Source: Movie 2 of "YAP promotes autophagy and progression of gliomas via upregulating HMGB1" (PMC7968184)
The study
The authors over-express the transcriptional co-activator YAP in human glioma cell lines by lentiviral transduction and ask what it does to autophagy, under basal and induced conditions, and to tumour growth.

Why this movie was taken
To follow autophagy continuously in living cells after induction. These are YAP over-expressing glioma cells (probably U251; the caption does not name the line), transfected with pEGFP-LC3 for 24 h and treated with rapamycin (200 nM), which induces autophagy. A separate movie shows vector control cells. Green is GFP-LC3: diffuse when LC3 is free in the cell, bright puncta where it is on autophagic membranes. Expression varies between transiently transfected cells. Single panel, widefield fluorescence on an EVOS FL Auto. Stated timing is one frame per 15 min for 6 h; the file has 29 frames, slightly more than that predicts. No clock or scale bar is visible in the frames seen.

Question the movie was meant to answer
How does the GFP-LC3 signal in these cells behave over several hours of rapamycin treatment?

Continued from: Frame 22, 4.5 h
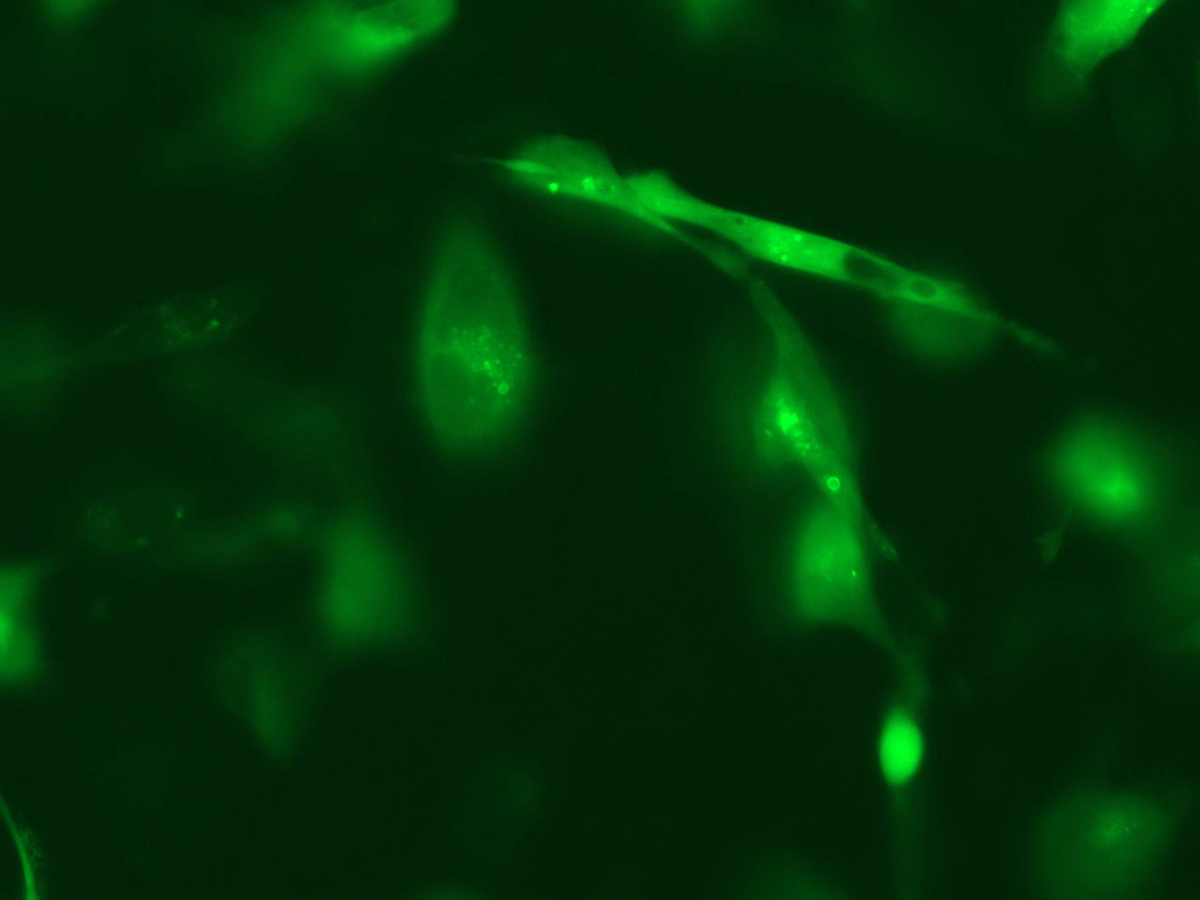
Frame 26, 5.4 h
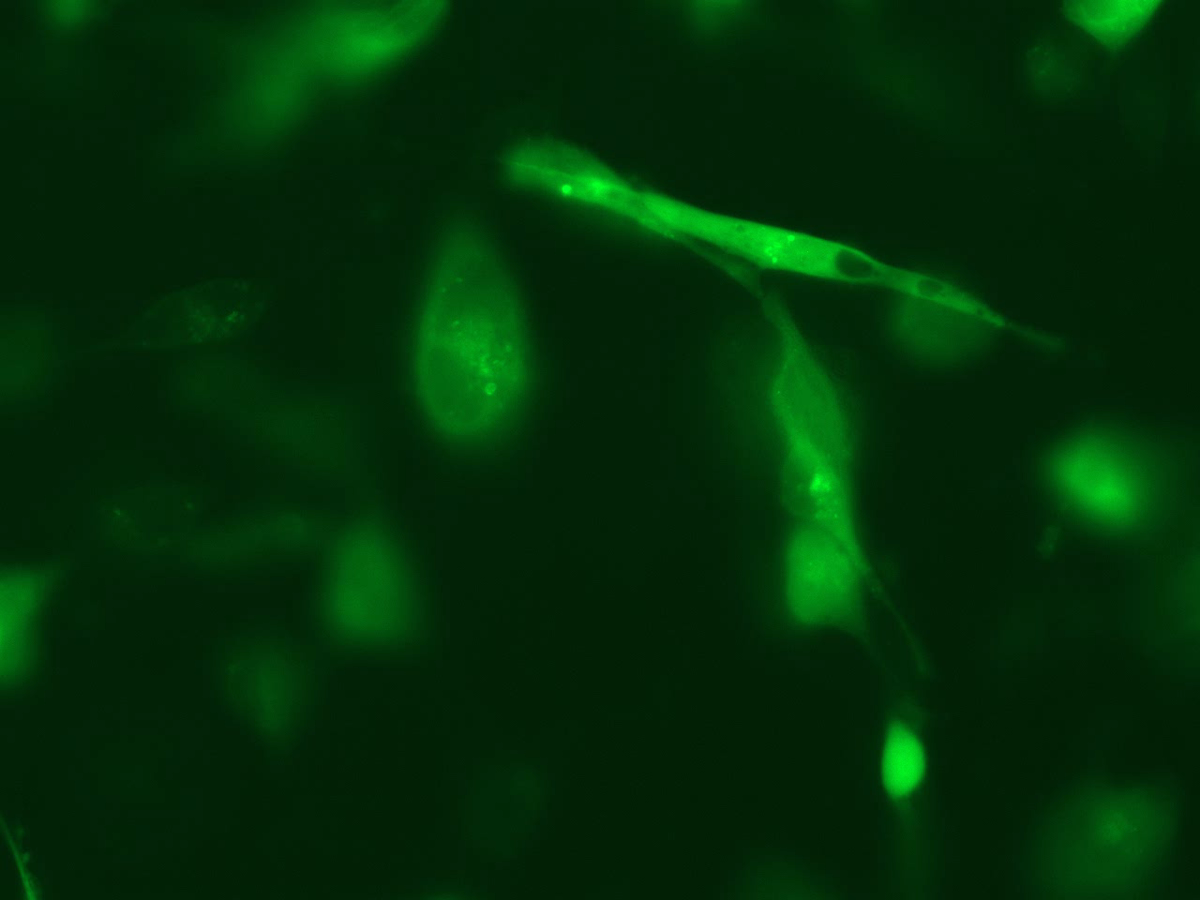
The heavily loaded cell proves to lie against or beneath a second, smooth cell. The smooth, puncta-poor region, which tapers up to the spindle group, has its own outline and overlaps the body that carries the LC3 cluster. As the two shift against each other, the cluster moves steadily down, away from the spindle group, becoming smaller and tighter; a thin lower process lengthens toward the compact cell. Migration of overlapping cells with contraction of the loaded one is the likeliest cause; the shrinkage could be compaction, some lysosomal clearance or focus.

The loaded cell loses its long-lived LC3 ring within one interval, by 4.7 h, while nearby puncta and the central cell's large body stay visible, so a general focus shift is unlikely. Acidification after lysosomal fusion, LC3 removal from the membrane, or movement out of plane could do this. Long persistence therefore need not mean that a vesicle is permanently blocked from degradation.

The central cell keeps its large LC3 body to 5.4 h, though it no longer shows a clear lumen and blurs at 5.1 h. The spindle-shaped group keeps its LC3 spots and vacuoles while withdrawing its fine left tip. LC3-positive membranes therefore persist late into treatment, without uniform clearance.

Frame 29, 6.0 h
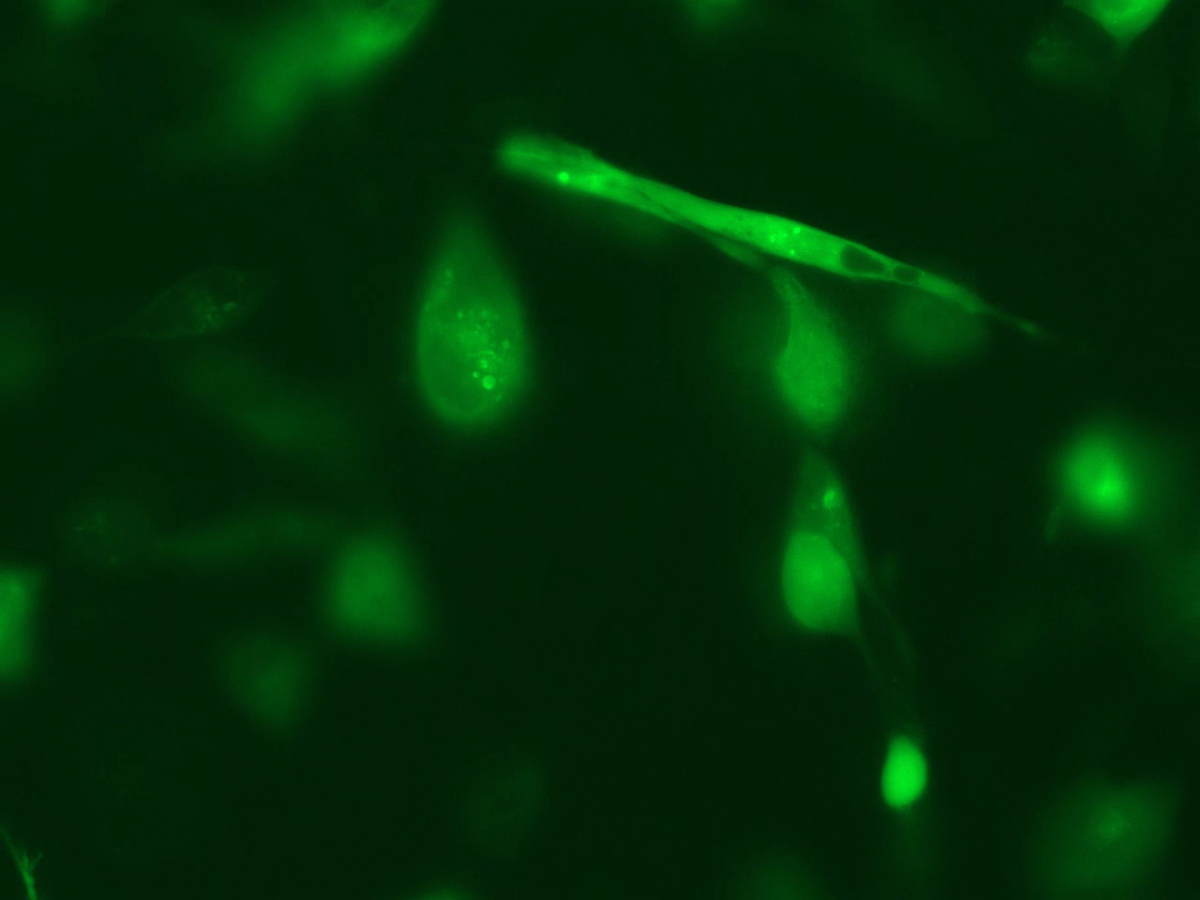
The smooth cell and the heavily loaded cell come apart. The smooth, puncta-poor one shortens and rounds toward the spindle group, the junction narrows to a neck by 5.8 h, and a gap opens by 6.0 h. The LC3 cluster stays below, in a tapering cell whose tip points back at the gap. Two overlapping migrating cells pulling apart is the likeliest reading, since I saw no mitotic rounding and they differ sharply in LC3 load, though late cytokinesis or a broken-off fragment remains possible. The cluster shrinks to one compact body, through compaction, clearance or focus.

The central cell's large LC3 body looks brighter, with a few smaller round bodies near it, but it is about as wide as it was at 4.3 h. It also sharpens just as the lower-lying left cells stay blurred, so better focus explains this more simply than growth or fusion. The spindle group keeps its LC3 spots and vacuoles, the bright spindle cell still holding several spots where it had one at 3.0 h. LC3-positive membranes therefore persist at six hours; flux remains unresolved.

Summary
Rapamycin inhibits mTORC1, which releases ULK1 to start autophagosome formation. LC3 is then lipidated and moves from the cytosol onto membranes, and lysosomes later clear those membranes. These YAP over-expressing glioma cells begin with mostly diffuse GFP-LC3, although a few already carry puncta. Between about 0.4 and 1.3 h, the elongated central cell and several others gain puncta, so LC3 is probably joining membranes faster than they are cleared. The central cell's count then stays level to 2.8 h. Large LC3 bodies form meanwhile, some resolving into rings: in the narrow left cell from 0.9 h, above the compact cell by 2.6 h, and in the heavily loaded cell by 3.0 h. One body sprouts tubules at 2.6–2.8 h. An upward focus jump at 3.0 h hides many lower cells. Afterwards the central cell, now shortened, holds a juxtanuclear cluster and one large LC3 body to 6.0 h, and the bright spindle cell gains LC3 spots. One ring disappears by 4.7 h, and two overlapping cells separate by 6.0 h.

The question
The movie answers the question partly. GFP-LC3 shifts from mainly diffuse toward punctate over the first 1.3 h, holds level to 2.8 h, then persists as clusters and larger bodies in the best-focused cells. The central cell shows this most clearly: about 10 distinct puncta at 0.0 h, 28 at 1.1 h, and 30–45 from 1.3 to 2.8 h. The rise holds when frames of similar focus are compared. Later counts fall with the focus jump and cell rounding, so they are not evidence of clearance. Puncta number alone cannot separate formation from slowed degradation, and some bodies may be aggregates. In the vector control movie, puncta are sparser (roughly 50–60 in the field against 150–240 here over the first 2.8 h, in about two-thirds as much cell area), although a few control cells also gain them. That fits a stronger punctate response with YAP, but these are single fields differing in expression and focus, and they differ from the start. Without an untreated movie, rapamycin's contribution cannot be assigned.

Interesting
First, LC3 tubules radiate from a large body in the arched upper cell at 2.6–2.8 h. Their existence is clear, their fate hidden by defocus. Autolysosome tubulation depends on mTOR activity (PMC4585463), so seeing tubules under rapamycin would be unexpected if they are of that kind. LAMP1 co-imaging with an mTORC1 activity readout would test this.

Second, LC3 rings can persist for over an hour at stable size. They could be amphisomes, slowly acidifying autolysosomes or single-membrane endolysosomes carrying conjugated LC3 (PMC11361636). I'm fairly confident they are vesicles, but not which kind. A pH-sensitive tandem LC3, ATG13 or FIP200 loss and correlative electron microscopy would help.

Third, the bright spindle cell keeps GFP-excluding vacuoles from the first frames to 6.0 h, apart from defocused intervals. They may be macropinosomes or swollen endosomes; dextran uptake with Rab5 and LAMP1 markers would test this.

Fourth, the central cell loses about half its projected area, mostly between 1.7 and 3.0 h. Changed adhesion or contractility, rapamycin or light stress could contribute; vehicle and low-light controls, with and without YAP over-expression, would distinguish these.

